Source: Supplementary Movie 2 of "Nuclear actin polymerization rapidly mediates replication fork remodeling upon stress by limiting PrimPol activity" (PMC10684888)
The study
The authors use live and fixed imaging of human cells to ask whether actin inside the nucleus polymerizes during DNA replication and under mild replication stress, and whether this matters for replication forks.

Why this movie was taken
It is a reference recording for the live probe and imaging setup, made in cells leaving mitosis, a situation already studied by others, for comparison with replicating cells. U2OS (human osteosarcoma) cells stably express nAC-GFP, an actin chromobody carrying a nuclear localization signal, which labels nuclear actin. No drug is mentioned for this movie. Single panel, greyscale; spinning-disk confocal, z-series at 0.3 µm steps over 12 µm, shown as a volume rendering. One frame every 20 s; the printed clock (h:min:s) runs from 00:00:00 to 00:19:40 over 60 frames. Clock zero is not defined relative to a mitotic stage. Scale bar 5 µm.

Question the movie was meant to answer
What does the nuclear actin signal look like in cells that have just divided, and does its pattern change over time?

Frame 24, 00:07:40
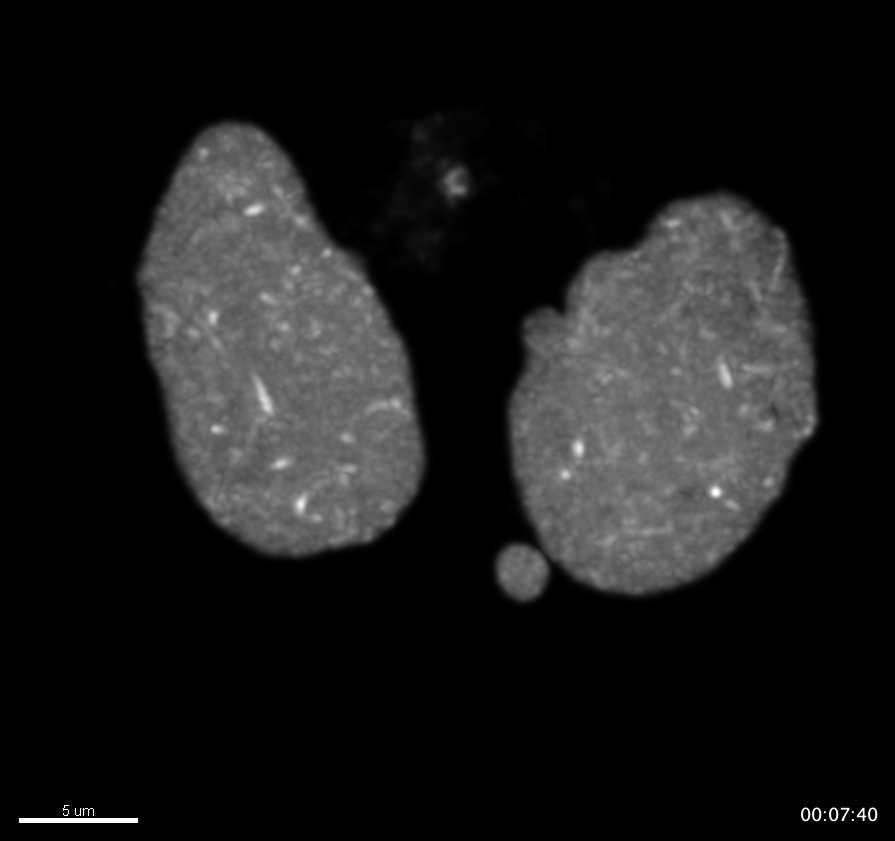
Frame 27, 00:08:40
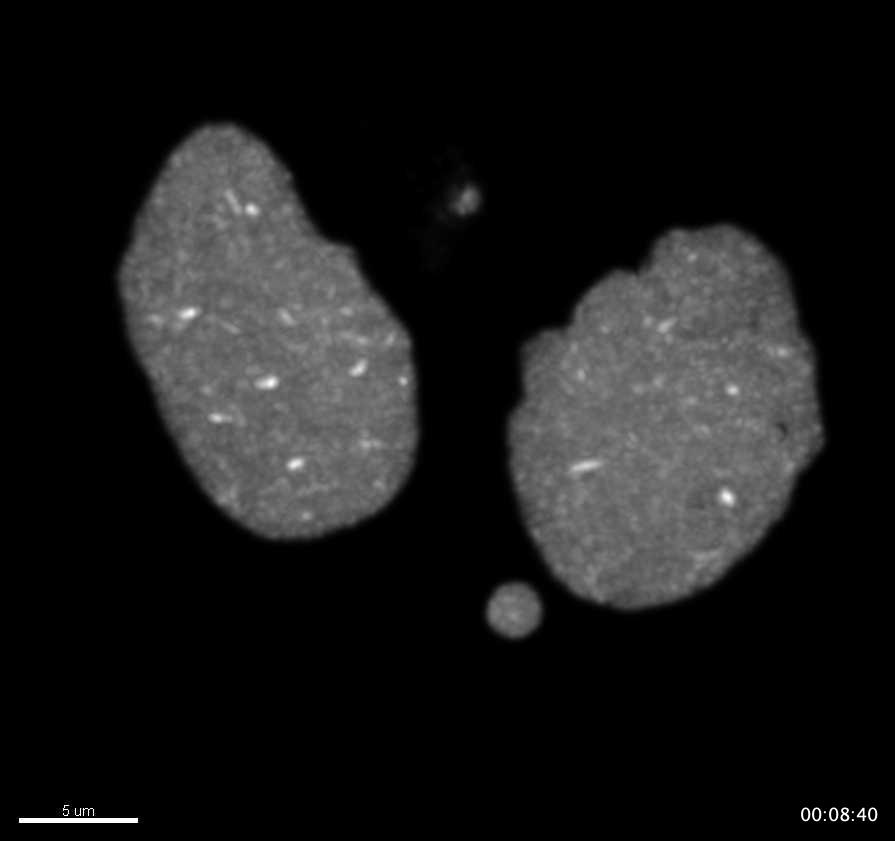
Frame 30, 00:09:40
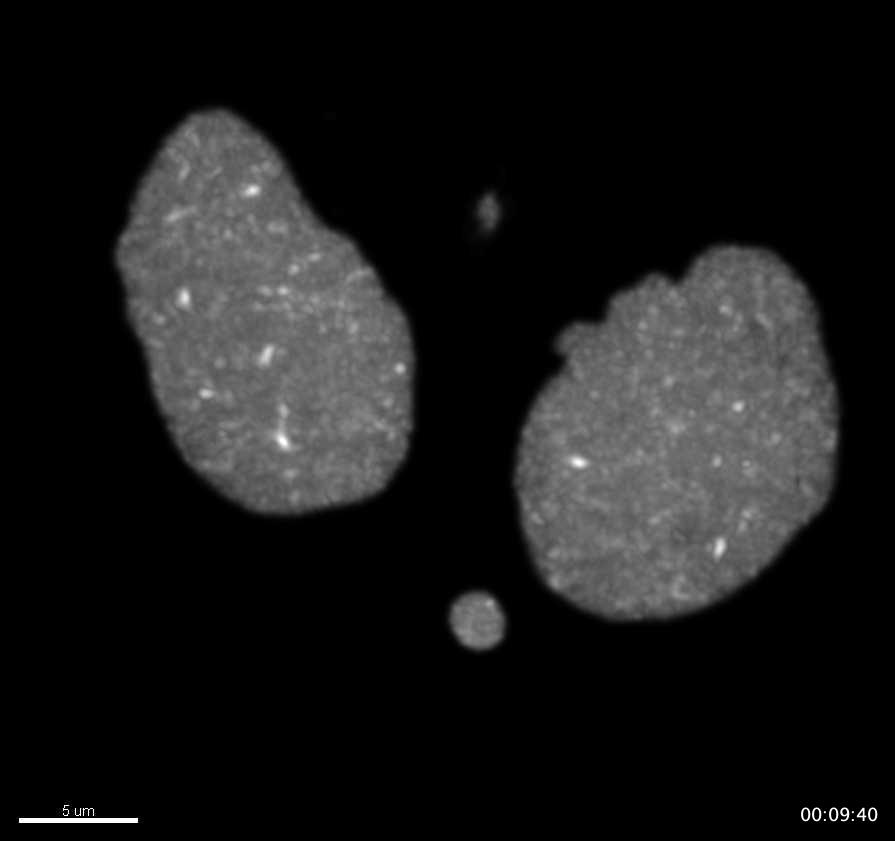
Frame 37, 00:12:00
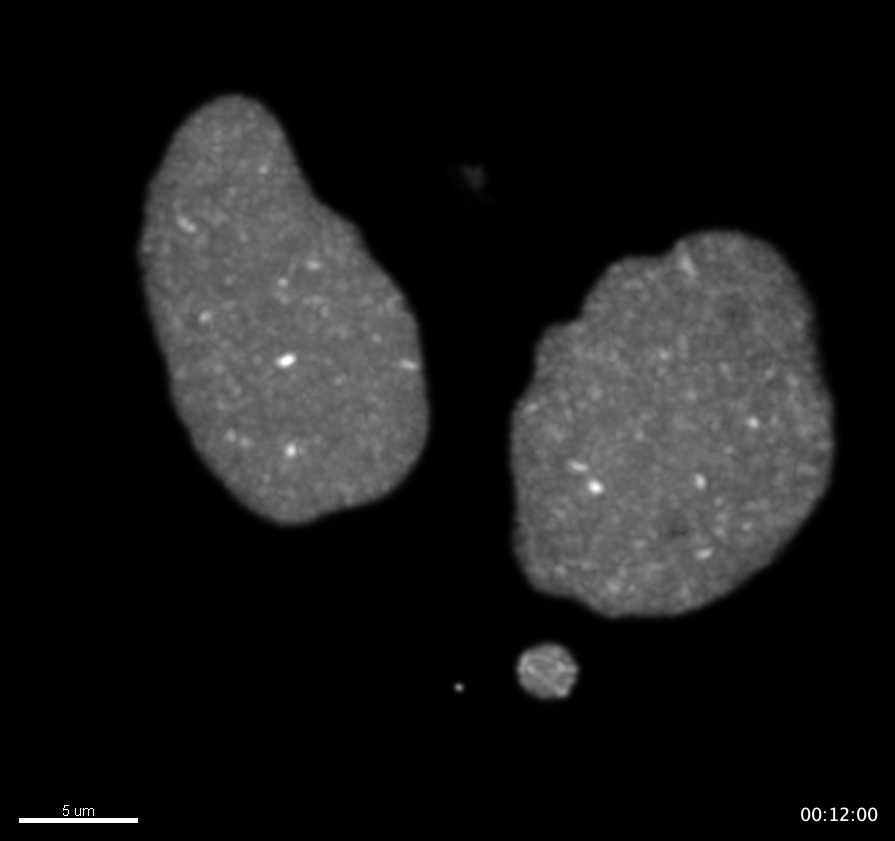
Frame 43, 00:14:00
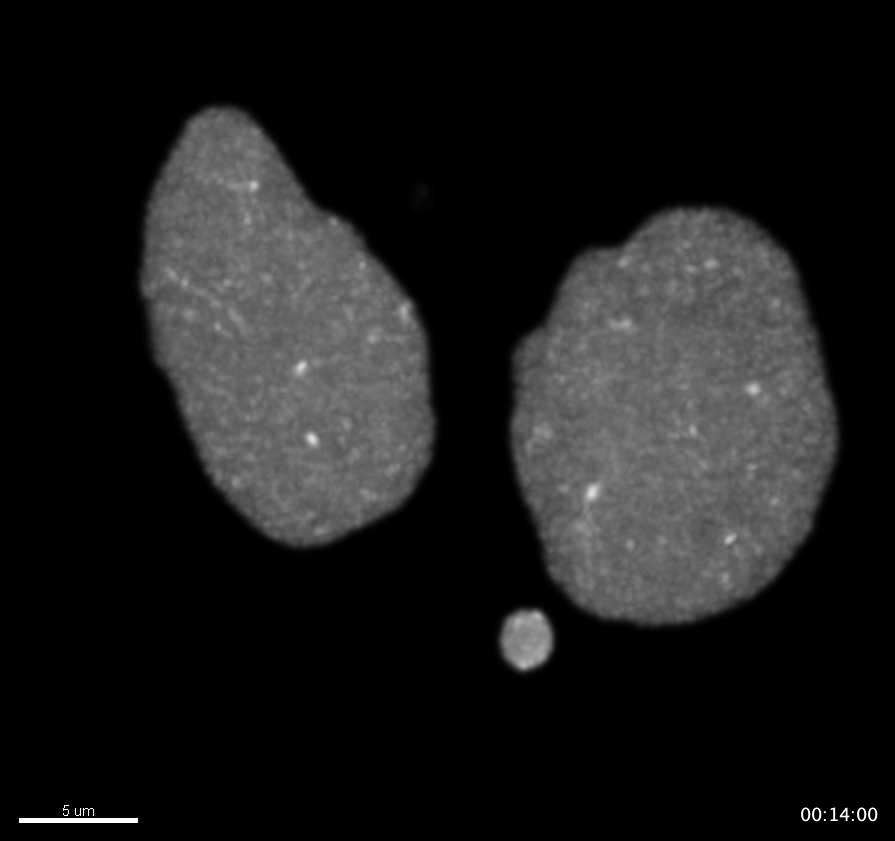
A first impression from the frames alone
A recurring actin site sits about 7 µm from the inner bundle for some 12 minutes and may be a third durable assembly. Seen: a spot, rod, thin V or spot pair lies in this region in frames 24-44, is faint around frames 46-54, and is clear again as a pair or single spot in frames 53-60. By eye from the sheets its distance from the inner bundle stays near 7 µm from about frame 30 to the end, although the line joining them swings counterclockwise by several tens of degrees. The notes read the late pair as possible repeated nucleation. Inference: it may be one persistent site that brightens, fades, splits and merges, such as a stable nucleation site or a tilting bundle. Its swing is not matched by the lower outer bundle, so the interior may shear rather than turn rigidly.

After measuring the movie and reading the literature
A third long-lasting actin spot after cell division
In one of the two nuclei of a single divided cell, a third small actin spot can be followed for the last 12 minutes, with a faint stretch of about three minutes, while most spots around it come and go and the nucleus turns.

What could not be tested comes first: without the original stacks or a DNA marker, neither the spot's 3D identity nor its turnover can be settled, and the evidence is one site in one nucleus of one daughter pair.

Nuclei re-forming after mitosis fill briefly with short actin filaments. This is known, and the source paper shows the movie only as a reference, with one early still. The question was whether a spot in the right nucleus is a third lasting structure or a place where unrelated filaments happen to appear.

The recurrence is real. The spot stays 7.3 ± 0.3 µm from the inner bundle. Its path scores 144; the best of 150 shuffled movies scores 96 and the best of 150 random starts 47. After aligning the nuclear outline, one fixed point there holds a clear spot in 69% of frames; the best of 251 other points reaches 22%. It is strong in frames 24-45 (90%) and 56-60 (100%).

The weak link is frames 46-55. There the spot is faint, the fixed place holds a clear spot in only 30% of frames, and some other place reaches 60%. A path of weak spots does cross the gap; 1 of 200 random starts did as well, and the path breaks under the strictest setting. No path led to the final spot from the known neighbour in 6 of 6 settings, while 5 of 6 joined the site to itself. One site that fades and returns is therefore likely; replacement by a new structure nearby remains possible.

The reader's motion claim needs correcting. The line from the inner bundle swings counterclockwise by about 32 degrees, but the outline turns about 24 degrees the same way, leaving some 8, close to the registration uncertainty. The structure that does not follow is the lower outer bundle, which slides about 3.5 µm; its distance from the site doubles from 4.8 to 9.6 µm, a measure that needs no alignment. A rigid tilt would need about 8.4 µm of depth and is unlikely. Such movement fits the range cited for early-G1 chromosome territories. Its cause is untested.

The sister nucleus also holds long tracks, but more than three tracks per nucleus beat shuffling, so I claim no set number. The S-phase movie had none, a weak control. Frame 38 copies frame 31 and must not be counted.

The nearest paper opened is a review of this transient pool and its alpha-actinin 4 component; the two primary papers could not be read. The source's fixed G1 cells with actin foci agree with spots remaining after mitosis. I rate this a modest extension of a known phenomenon.

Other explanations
1. Chance recurrence of unrelated spots over the whole span: disfavoured, 144 vs maximum 96 (150 shuffles), 69% vs maximum 22%. 5%.
2. Two successive structures, the first fading in frames 46-55 and a new one appearing near it: for, contrast drop, recurrence only 30% in the gap, no 6.5 SD path at the narrow gate; against, weak path matched by 1 of 200 random starts. 20%.
3. Hand-over to neighbour D: D was 2.2 µm away in frame 51; no path from D reaches the final spot in 6 of 6 settings. 5%; D may still be one member of the late pairs.
4. Repeated nucleation at a lasting place versus a lasting polymer: not separable without FRAP or faster stacks. 40%, inside the main reading.
5. A bundle tilting in the view explains rod, V and spot shapes: possible, untested. 40%, compatible with persistence.
6. Rigid 3D tilt explains the changed geometry: needs about 8.4 µm early depth difference with A-B and A-C nearly unchanged. 10%.
7. Artefact: frame 38 is one; spots move with the nucleus, so not hot pixels. 2%.
8. Probe-prolonged filament life: no second probe; 20%, compatible.

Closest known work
Nearest opened: PMC10885181, review, citing Baarlink 2017 for transient nuclear actin polymerization at mitotic exit and Krippner 2020 for alpha-actinin 4 as a critical component of these filaments. Same: stage and chromobody probe. Left as new: one site followed for minutes, and unequal motion of two sites. The passages read give no single-site lifetimes.
PMC7645226 (Krippner 2020): tried, not in open collection; may already show durable bundles. Baarlink 2017: not found by search, not read.
PMC7052122 (opened): cofilin-1 controls turnover of this pool; no single-site tracking in passages read.
PMC8067577 (opened): cites early-G1 chromosome territory movement of 0.47-4.44 µm; B's about 3.5 µm fits.
PMC10684888 (source, opened): foci in fixed G1 cells, Fig. 1b.
PMC4577826, PMC5053997 (abstracts only): clusters or stable rods after damage, stress or mutation.

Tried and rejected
Rejected: chance recurrence over the whole span; hand-over from D; rigid 3D turn (unlikely); C's swing as the sign of shear; frame 38 as evidence. Withdrawn: 'about three durable sites per daughter', because tracks 4-6 also exceeded their shuffle maxima (right 102/40, 87/40, 85/52; left 156/96, 148/100, 113/84), so three is not a natural count. Against my reading: gap-window recurrence 30% vs 60% maximum elsewhere; strict threshold breaks the path. Movie 3 control weak: few spots, strong stripes.

